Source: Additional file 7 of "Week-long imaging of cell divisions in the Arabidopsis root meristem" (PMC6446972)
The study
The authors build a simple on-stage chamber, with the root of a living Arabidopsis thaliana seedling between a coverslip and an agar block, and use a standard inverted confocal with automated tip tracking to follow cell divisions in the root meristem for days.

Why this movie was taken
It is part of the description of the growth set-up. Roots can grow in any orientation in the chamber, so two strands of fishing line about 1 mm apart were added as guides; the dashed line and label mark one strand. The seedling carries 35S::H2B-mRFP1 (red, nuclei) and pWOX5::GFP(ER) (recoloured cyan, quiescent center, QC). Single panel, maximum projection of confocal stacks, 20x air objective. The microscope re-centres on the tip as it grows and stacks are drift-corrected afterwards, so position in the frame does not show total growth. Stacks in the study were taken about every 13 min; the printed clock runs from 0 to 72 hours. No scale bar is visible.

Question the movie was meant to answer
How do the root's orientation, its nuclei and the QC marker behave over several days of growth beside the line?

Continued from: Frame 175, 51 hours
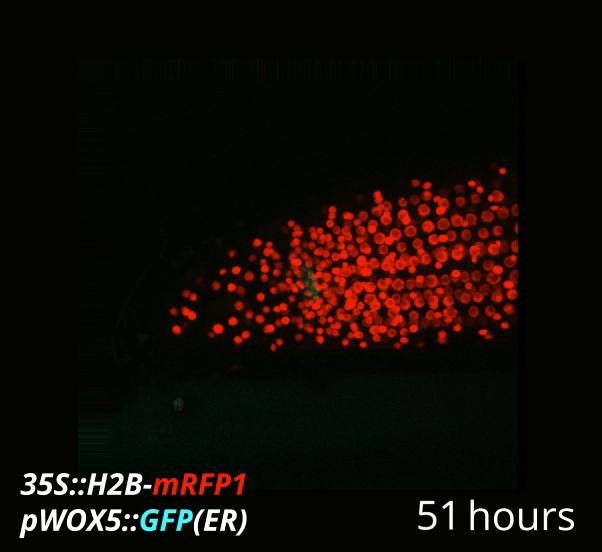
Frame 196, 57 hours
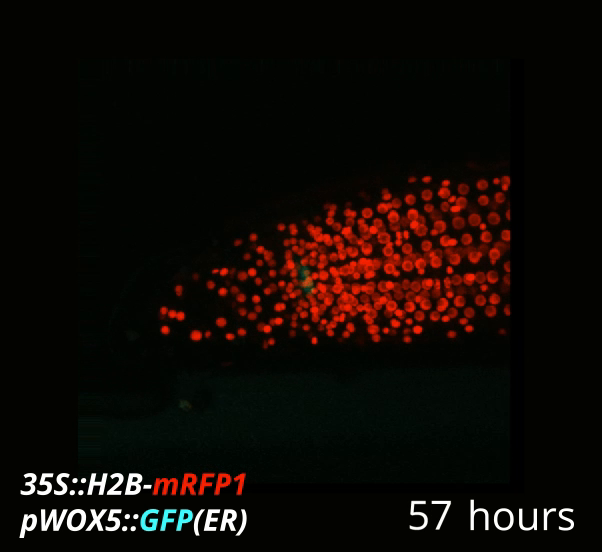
The meristem is still expanding and dividing while its oldest cap cells slide loose. Trackable nuclei gain roughly 15% in distance from the QC on the far flank and about 11% facing the line, further weakening the idea that one-sided meristem growth sets the tilt, which eases by about 2° toward the line's direction.

Three divisions can be followed to daughters. In a central file a plate near hour 53 splits into bars and then two small nuclei; on the far flank the same happens between hours 56 and 57; and a second central cell separates at hour 57, its two halves still moving apart. Each pair lies along its file, so the new cells lengthen the meristem.

At the tip, the large nucleus that lagged seems to move forward into the leading group around hour 53, as if its cell slipped. The debris at the line's edge stays almost level with the leading nuclei for hours while the meristem keeps expanding, so the tip probably carries it along, and its slow drift is no measure of growth. The faint arc stays just ahead of the cap, suggesting attached mucilage or wall.

WOX5-driven GFP remains faint but confined to its boundary.

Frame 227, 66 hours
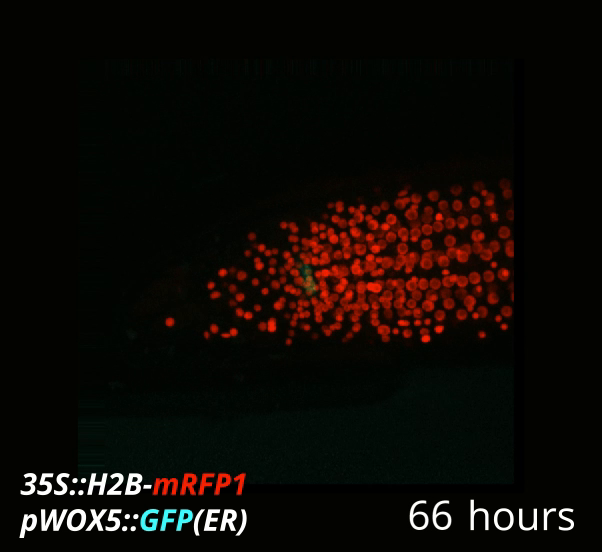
The next cap layer is now detaching and dying. At hour 57 a group of leading nuclei sat ahead of the inner cap; by hour 61 a gap separates them from it. Some then fade over successive stacks and others vanish from one stack to the next near hour 64, leaving one. Faint diffuse signal fills their former cell outlines as they go, which fits nuclear breakdown better than movement out of depth. Distal cap cells are known to be shed in packets and to die during and after release (PMC7615778). The arc ahead of them also fades.

The root is clearly advancing: a mark on the line passes shootward between hours 60 and 64 at about two-thirds of the root's visible width per hour, slower than on the first two days. The earlier debris barely lagged before vanishing, so it was probably carried by the tip. A gap to the line then opens. Between about hours 62 and 67 the line's bright edge steps away from the root, first beside the cap, then beside the QC and meristem, as if the tip had grown past the stretch where the line lay close. The files turn little.

Flank nuclei move roughly 17% farther from the QC. Two neighbouring far-flank cells divide near hour 59 and another near hour 65, each leaving paired nuclei. WOX5-driven GFP stays at its boundary even as H2B signal dims by hour 66.

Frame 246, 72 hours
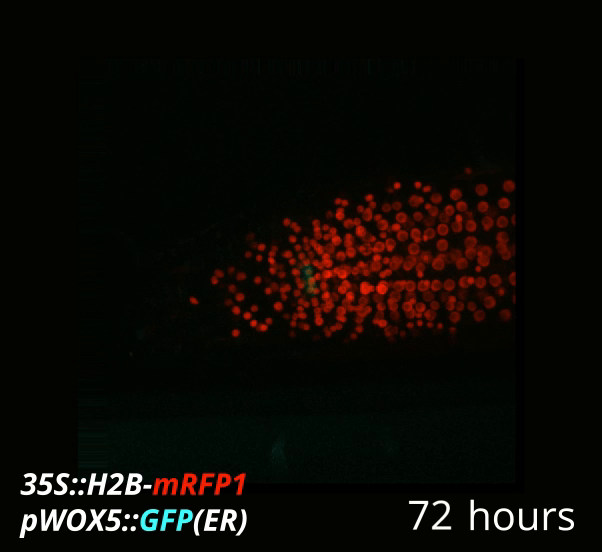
The root is still growing and renewing its cap at the end of three days. Faint marks on the line drift steadily shootward from hour 69, passing by about two-thirds of the root's visible width each hour, as at hours 60–64, so the tip keeps advancing without slowing further.

The last nucleus of the detached cap layer dims over about an hour and is lost by hour 68, as diffuse signal spreads through the surrounding cell outline, probably that cell's death. Another leaves the inner cap between hours 69 and 70, then stays ahead, small and elongated. That abrupt step suggests a slipping, loosening cell rather than growth. Line-facing cap nuclei stretch and vanish by hour 71, probably dying or leaving view; slight rolling is likely too, since new nuclei appear on the far flank by hour 72.

Divisions remain scattered, and two leave clear daughters. A nucleus far shootward in a central file condenses and splits near hour 68, and a line-facing one forms a bar, then two bars, then two round nuclei side by side between hours 70 and 72.

WOX5-driven GFP, though dim, still marks the cap–meristem boundary, so QC position survives repeated shedding. The root ends within a few degrees of the line's direction but stands off from it, with a gap now running along the whole visible tip. That direction is consistent with guidance, but this movie alone does not test the line's effect.

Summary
The root tip renews itself in two directions around the quiescent center (QC). Meristem cells divide and expand shootward, while the cap replaces cells lost at its surface. For 72 hours, WOX5-driven GFP marks one small cluster at the cap–meristem boundary. H2B shows scattered, unsynchronized divisions throughout: many can be followed from condensation through plate and paired bars to two daughters in about an hour, from hours 3–4 to hours 70–72, nearly always along the file. Flank nuclei move away from the QC at about 3% of their distance per hour, falling only slightly by the end. The tip advances throughout but slows: marks on the line pass at about 1.75 visible root widths per hour near hour 5, 1.2 near hour 25, 0.85 near hour 40 and 0.65 from hour 60. Outer flank cap cells are already dying in the first hours. The outermost layer at the tip begins to separate around hour 9, stands clear by hours 22–24 and loses its nuclei by about hour 43. A second layer loosens from hour 36 and is gone by hour 68.

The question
The movie answers this well for the QC marker's position and for the nuclei. GFP keeps its place throughout. Its brightness does not hold: it drops to about a third within four hours, partly with the line's background, and to under a fifth by hour 33, where it stays. The second drop is not matched by the line, so bleaching or weaker expression is likely, but the domain is never lost or displaced. Nuclei stay in files and keep dividing, although projection and rolling prevent full lineages or division rates. The root's files stay within about 9° of the line's direction: most tilted at hours 27–33, straighter at 43–46, tilted again near 50, and within a few degrees at 72. In the study's companion movie of a root without fishing line, the tip's direction swings by more than 200° and back within three days. That contrast supports guidance, but it is one root each and gravity's direction is not shown. The QC keeps its distance from the line until about hour 62; then a gap opens, first beside the cap, and persists.

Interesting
First, the cap sheds in two rounds, about a day or more apart, and diffuse signal often fills a cap cell's outline as its nucleus fades. This fits nuclear breakdown after the layer has separated, as described for shed cap cells that die during and after release (PMC7615778, PMC10231456). I am fairly confident of the loss and the order, less so for single cells, since depth can hide nuclei. A viability dye with a membrane marker would test it.

Second, the tip's advance falls by about 60% while the meristem's relative expansion falls by only about a quarter. The slowing therefore probably lies mainly in the elongation zone, out of view, perhaps from confinement, imaging stress or ageing. The early speeds rest on single marks. A wider view and rarely imaged controls would help.

Third, the cap ahead of the QC is shorter at hour 72 than at hour 0, and nuclei near the QC look sparser, so shedding may outpace replacement. Confidence is low, because rolling, depth and dimming could contribute. Counting cells per layer in full stacks would test it. Through hour 36 the upper surface also rolls slowly one way and far-flank nuclei usually outpace line-facing ones; the two become more alike afterward, so the difference may owe more to rolling than to one-sided growth.

